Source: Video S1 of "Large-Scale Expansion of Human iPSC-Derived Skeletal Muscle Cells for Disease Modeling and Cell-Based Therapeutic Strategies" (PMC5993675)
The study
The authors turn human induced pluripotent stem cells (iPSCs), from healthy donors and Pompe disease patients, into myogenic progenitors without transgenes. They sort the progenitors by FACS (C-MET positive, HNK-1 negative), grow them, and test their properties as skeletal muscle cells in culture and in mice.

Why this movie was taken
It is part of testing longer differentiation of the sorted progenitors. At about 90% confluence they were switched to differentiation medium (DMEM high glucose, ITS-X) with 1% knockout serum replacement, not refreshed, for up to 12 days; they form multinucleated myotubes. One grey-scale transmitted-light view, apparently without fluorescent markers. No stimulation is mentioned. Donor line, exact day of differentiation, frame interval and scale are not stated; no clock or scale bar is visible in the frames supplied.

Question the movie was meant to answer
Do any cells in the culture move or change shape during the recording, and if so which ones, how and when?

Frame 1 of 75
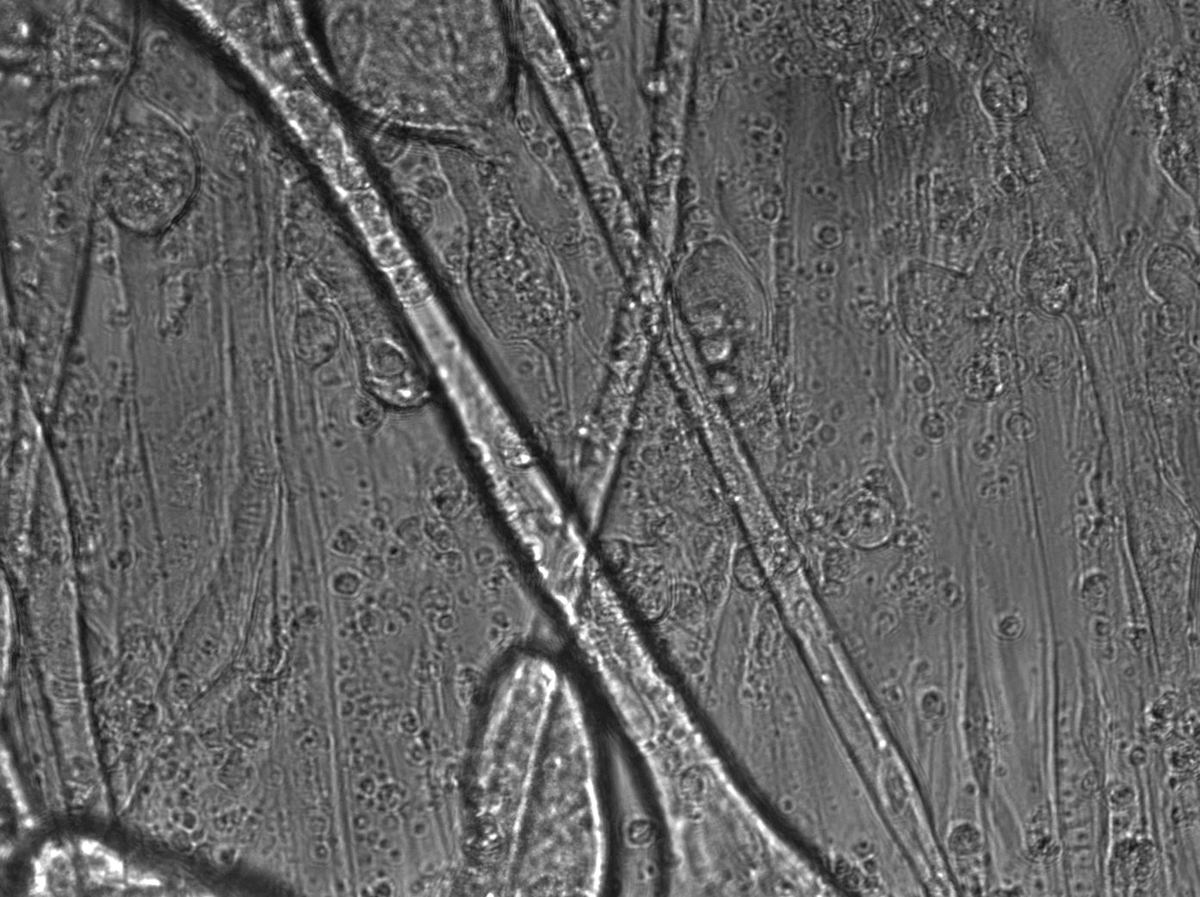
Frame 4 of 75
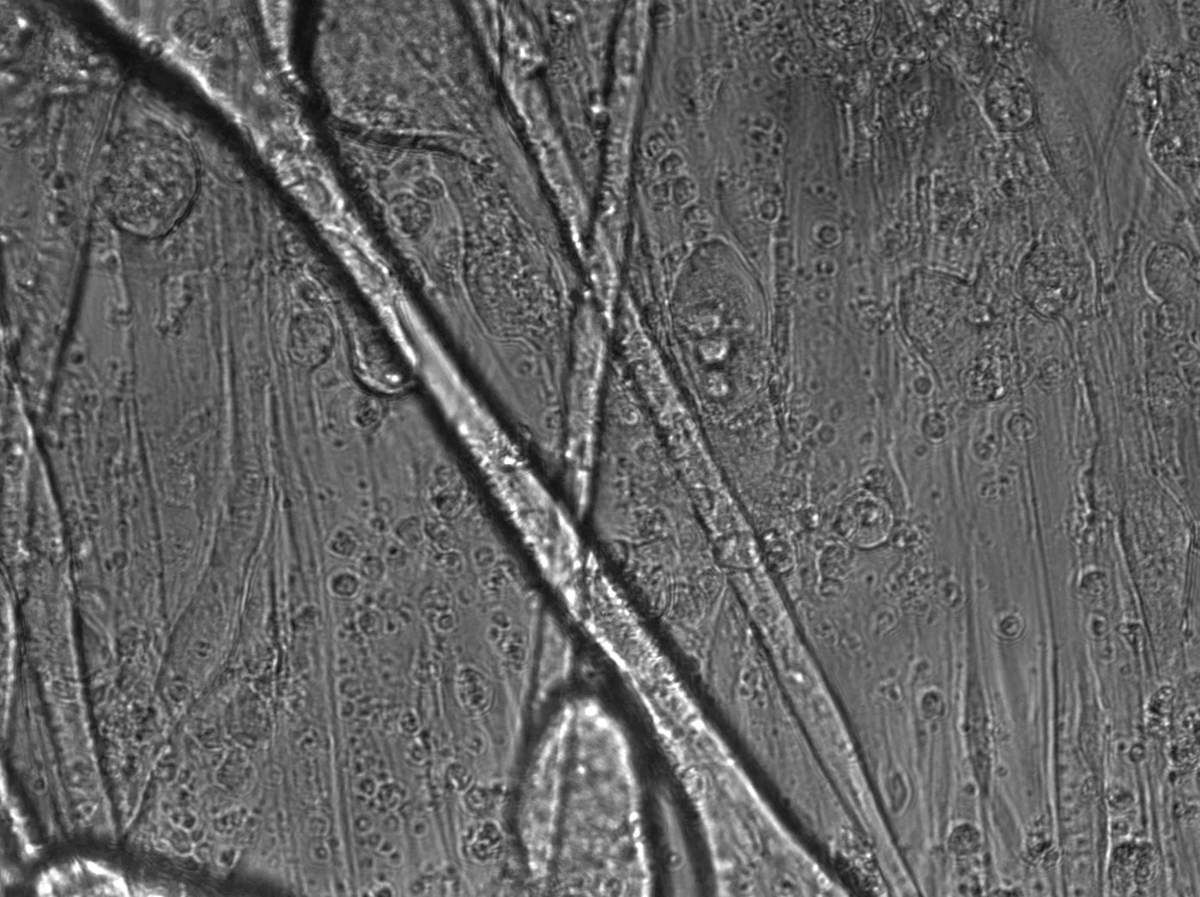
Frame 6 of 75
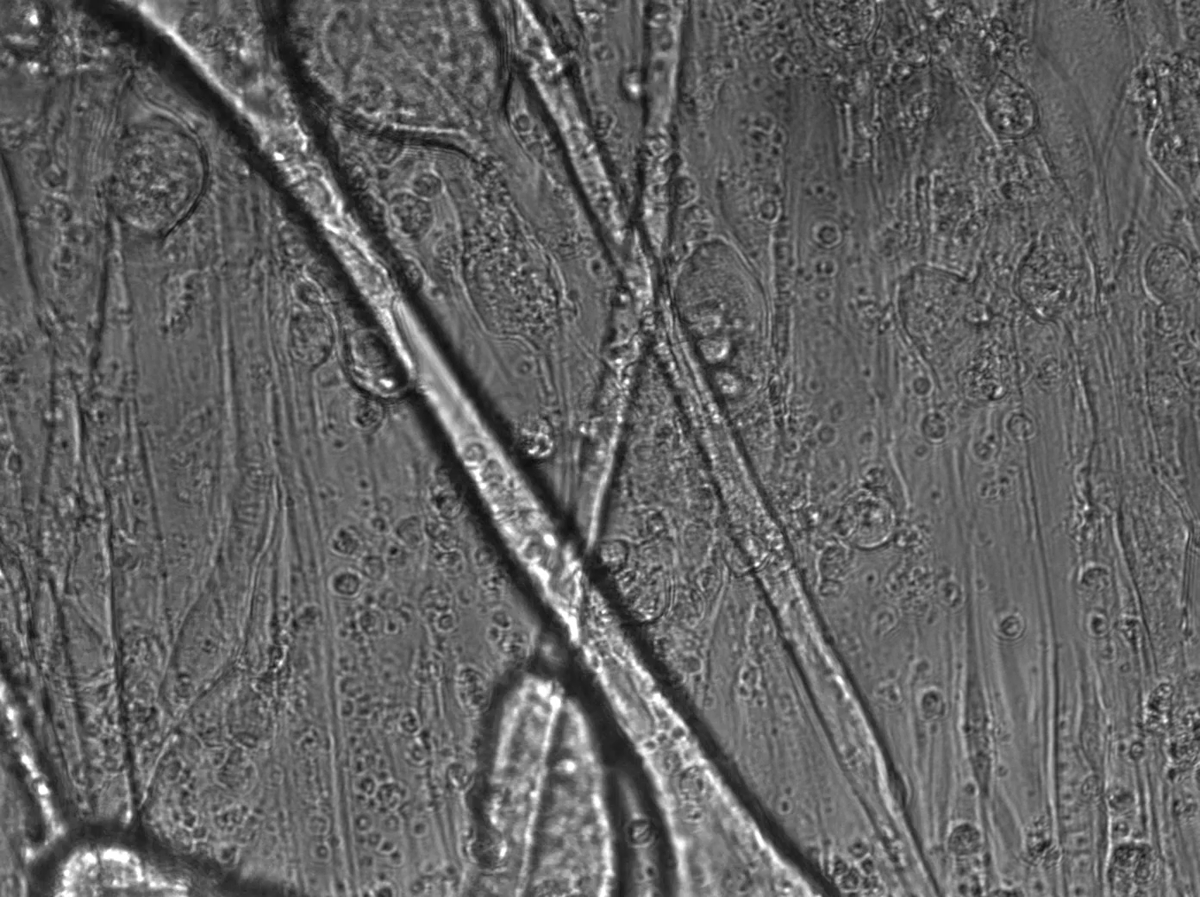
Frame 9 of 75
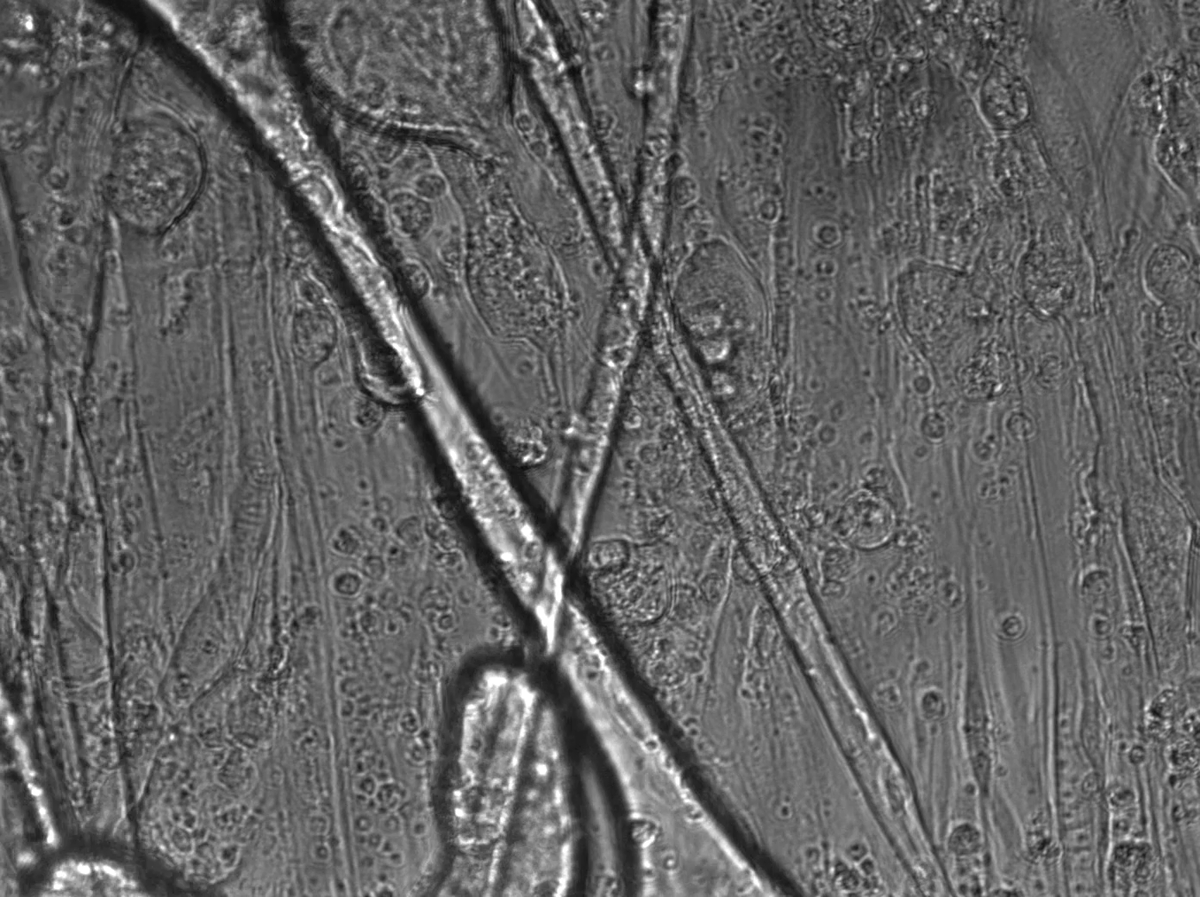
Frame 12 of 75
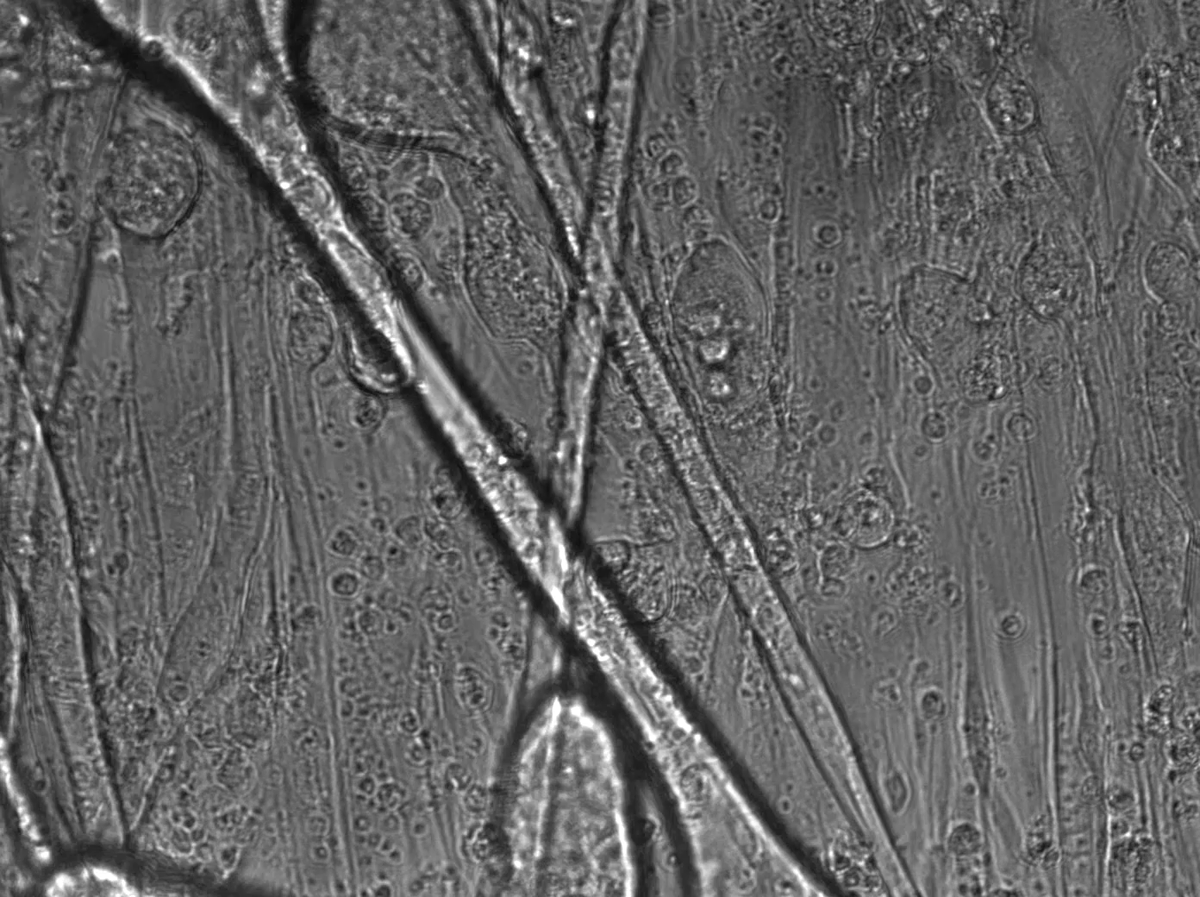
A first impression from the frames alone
The thick myotube seems to have two resting states: it leaves one at the first twitch and goes back toward it from the fifth. Seen: in frames 1-2 the refractile body lies over the thick myotube, and fine cross-ridges mark the stretch below the crossing. In the rests from about frame 8 to frame 45 the body sits at or outside the margin, the ridges are largely gone and a smoother surface with round outlines shows. From the fifth twitch on (frames 46-68) the body often rests over the myotube again, the ridges persist even at rest, and the cell regains its frame 1 position by about frame 68. Position, surface texture and attached body therefore change together, and the change outlasts single twitches by many frames. Interlaced or blurred motion cannot explain ridges in still frames. Inference: the myotube may roll or twist about its long axis between two stable tethered positions, or one portion may keep a residual active tension that wrinkles its surface. The notes treated the ridges, the body and the rest position mostly separately.

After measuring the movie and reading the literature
Sliding muscle cell unveils floor, not two states
In one movie, one twitching muscle cell comes to rest up to about 20 pixels to the side and later drifts back, and the ridges that seem to come and go on it at and below a crossing are the still culture floor seen through the cell as it slides, not a change of its surface.

The first reader proposed that a thick myotube has two resting states, marked by its position, its surface ridges and a small body at its edge, perhaps because it rolls or stays partly contracted.

What speaks against my own answer comes first. High on the cell, above the body, the pattern moves with the cell when start and end are compared with the middle (91 of 91 pairs); just below that the test is undecided. The body is not perfectly still. And the second movie does not show the effect clearly. I therefore limit the claim to one myotube, at and below its crossing.

The shift itself is real. The midline rests at 24 px at first, mostly near 5-10 px in the middle of the movie, and at 24-25 px from frame 65, over a floor that moves under 1.3 px. But rests also fall at 14.5, 15, 17.5 and 18.5 px, and the cell creeps while resting. This is graded, not a switch. Ridges follow position (Spearman 0.62), yet are also strong at the far-left rests of frames 9-11, which two states would not predict.

The ridges are not wrinkles of the cell. If they were, they should travel with it. Along the right rim below the crossing, the pattern fits better as fixed in the dish in 418 of 418 frame pairs at least 3 px apart. In the core, fixed wins in 692 of 692 pairs at four places and about nine in ten at two higher ones. Comparing the supposed states directly, fixed wins in 364 of 364 pairs at the lower four places. The carried result higher up shows that the test can find carried structure. So here the clear cell acts as a sliding window over debris and cells.

The body follows the cell by only about a fifth of its movement, in the 36 of 75 frames where it matches well. It is mainly covered and uncovered.

Why the resting line shifts is untested. Pull from connected cells with slow relaxation is plausible; slow settling also appears in the second movie. A single resetting twitch is too simple: frame 46 pushes the cell right, but the next twitch takes it left again. Force, calcium, surface beads and focus stacks would be needed.

The paper reports only spontaneous contraction; Figures 2 and S2 show fixed stains. The nearest opened paper notes that twitching myotubes loosen from the plate. The two-state surface claim is an artefact of seeing through a moving cell; a small, ordinary shift of position remains.

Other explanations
1. Rolling or twisting between two tethered positions. Needs surface texture to cross the cell and a body carried round. Floor-fixed texture would also cross the cell, but it keeps exact dish positions (within 1-2 px) and the body barely follows; at T80 the pattern keeps its place relative to the cell, which is sliding, not rolling. About 4%; rolling of a featureless cell cannot be excluded without surface beads.
2. Residual contraction wrinkling the surface. Needs ridges carried with the cell; 0 of 418 rim pairs do this. About 2% below the crossing; untested for the carried pattern at T80, whose nature is unknown.
3. Stage drift or brightness change: floor under 1.3 px, brightness steady. Under 2%. A height change of the cell itself, altering its lens effect, is untested and could contribute.
4. Bistable position without rolling: rests at 14.5-18.5 px and creep argue against it. About 7%.
5. Spliced or repeated frames: last frames resemble frame 1 (0.93) but are not copies. Under 2%.

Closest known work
PMC4672046 (opened) is nearest: spontaneously twitching human stem-cell myotubes 'tended to detach from the culturing plate due to their twitching'. Same: twitching and loosening. Differs: no resting-position record, no see-through texture.
PMC10427763 (opened): brightfield tracking of light-driven myotubes with contraction and relaxation phases, tracked at myonuclei. Differs: 2-s records; no lasting shift in the passages read.
PMC5993675 (source, opened): contraction only.
PMC9378739 (listing only): wrinkles in an elastic substrate report myotube force; not wrinkles of the cell.
Left as new: only the graded sideways resting shift in one cell, ordinary in kind.

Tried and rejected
Whole-region correlation shows blocks resembling states but mixes motion with texture. Raw-patch matching slid along the bright rim. The first rim-included texture test was ambiguous, with 0.79 carried at one place. Trimming rims and normalising contrast, then testing the right-rim ridges and start/end v middle directly, settled it below the crossing but not higher up. Neighbour tracking was too poorly matched to time who pulls. My first draft said the body stayed put over a 39 px cell range; that overreached, because the twitch frames match badly, and is now 21.5 px over 36 frames.

